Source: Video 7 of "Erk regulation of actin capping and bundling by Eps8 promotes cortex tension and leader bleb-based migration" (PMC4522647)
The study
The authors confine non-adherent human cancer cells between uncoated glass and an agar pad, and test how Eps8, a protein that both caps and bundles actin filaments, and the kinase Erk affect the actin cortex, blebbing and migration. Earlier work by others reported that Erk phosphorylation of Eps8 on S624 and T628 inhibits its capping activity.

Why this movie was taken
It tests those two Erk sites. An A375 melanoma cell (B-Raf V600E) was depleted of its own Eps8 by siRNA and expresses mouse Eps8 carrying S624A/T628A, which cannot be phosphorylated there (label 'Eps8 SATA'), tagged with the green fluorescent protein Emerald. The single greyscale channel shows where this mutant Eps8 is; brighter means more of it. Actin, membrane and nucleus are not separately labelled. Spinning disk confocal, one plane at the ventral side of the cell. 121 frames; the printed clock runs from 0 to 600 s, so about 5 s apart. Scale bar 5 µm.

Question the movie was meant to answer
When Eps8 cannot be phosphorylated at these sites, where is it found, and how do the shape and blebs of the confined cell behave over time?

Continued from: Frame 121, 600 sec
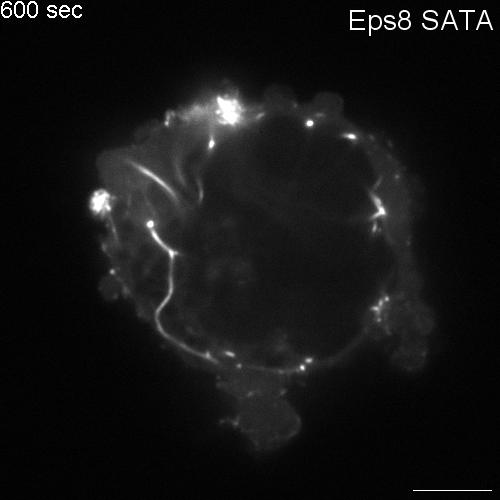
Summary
A confined cell with little to grip is shaped by its contractile actin cortex. Pressure, probably myosin-driven, pushes membrane out where the cortex is weak, then a new cortex forms under the bleb and draws it back. This A375 cell repeated that cycle for 600 s without travelling; its centre stayed within about 2 µm. Blebs often emerged with only dim cytoplasmic mutant Eps8, commonly gained a patchy rim within about 5-15 s, and usually shrank over tens of seconds, as in the large right-flank bleb (445-490 s). Some stayed nearly rimless until they flattened.

The cell began irregular, with wide bulges and a process. It was most compact at 350-375 s while still blebbing, bulged again by 450 s, and bulged once more below the nucleus and at the lower right by 600 s.

Inside, Eps8-bearing cables, probably actin bundles, bent, broke and joined, and formed a right-flank arc (320 s). By 600 s one long cable reached the lower margin. At the cable-rich end, collapsing blebs left dense Eps8 clumps that dispersed and re-formed. Each frame seems to have been contrast-stretched separately, so brightness can be compared within a frame but only loosely over time.

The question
The movie answers the descriptive question clearly for this one cell, at one ventral plane. Non-phosphorylatable Eps8 appears in patchy cortex and bleb rims, marginal clumps, spots, rods and long cables, with a dimmer cytoplasmic pool and little over the probable nucleus (0, 155, 320, 600 s). In neurons too, this mutant associates more with actin-rich structures, and phosphorylation at these sites lowers capping by Eps8 with its partner Abi1 (PMC2696597). The cell keeps making short-lived blebs at changing sites. No large bleb persists: the large round one at 450 s covered about 12 µm², some 3-4% of the cell.

Confined melanoma cells elsewhere form one very large, stable leader bleb with flowing cortical actin (PMC8253594). In the same study's movies, Eps8 without the mutation marks such a bleb, about as large as the visible cell body and kept for 600 s, with a fine mesh in place of thick cables, and a capping-deficient Eps8 cell also makes large blebs. A bundling-deficient Eps8 cell makes only small ones. This cell's failure to form a leader bleb therefore fits unrestrained capping working against it. These are single cells, with different focal planes and time scales, so the comparison is suggestive. Capping, bundling and cortical tension were not measured.

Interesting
1. Bundle loss can precede blebbing. The right-flank cable had shrunk to a faint stub by 440 s, with no bleb yet, and a bleb stood there by 445 s. Bundles may reinforce the cortex locally. Confidence is low to moderate: at 360-365 s loss and bleb overlapped, at 490 s loss followed blebbing, and at 425 s a bleb stood outside an intact cable. Test by cutting cables with a laser while imaging membrane and actin.

2. Eps8 may arrive after cortex assembly starts. Rims lagged bleb emergence, and shallow blebs flattened without a clear rim. Eps8 may stabilise or organise cortex rather than begin it. I am fairly sure of the lag, but not of the order relative to actin. Test with two-colour imaging of Eps8 with actin, ezrin or myosin.

3. Cables join into longer structures while one end collects clumps. Sliding and crosslinking could produce the 600 s cable, and repeated bleb collapse the clumps. Continuity is visible, but the mechanism is a guess and focal drift remains possible; a process that faded at 165 s and returned at 200 s in nearly the same place shows how focus can mimic loss. Test with fast z-stacks, photobleached marks on cables, myosin inhibition and a bundling-defective Eps8.

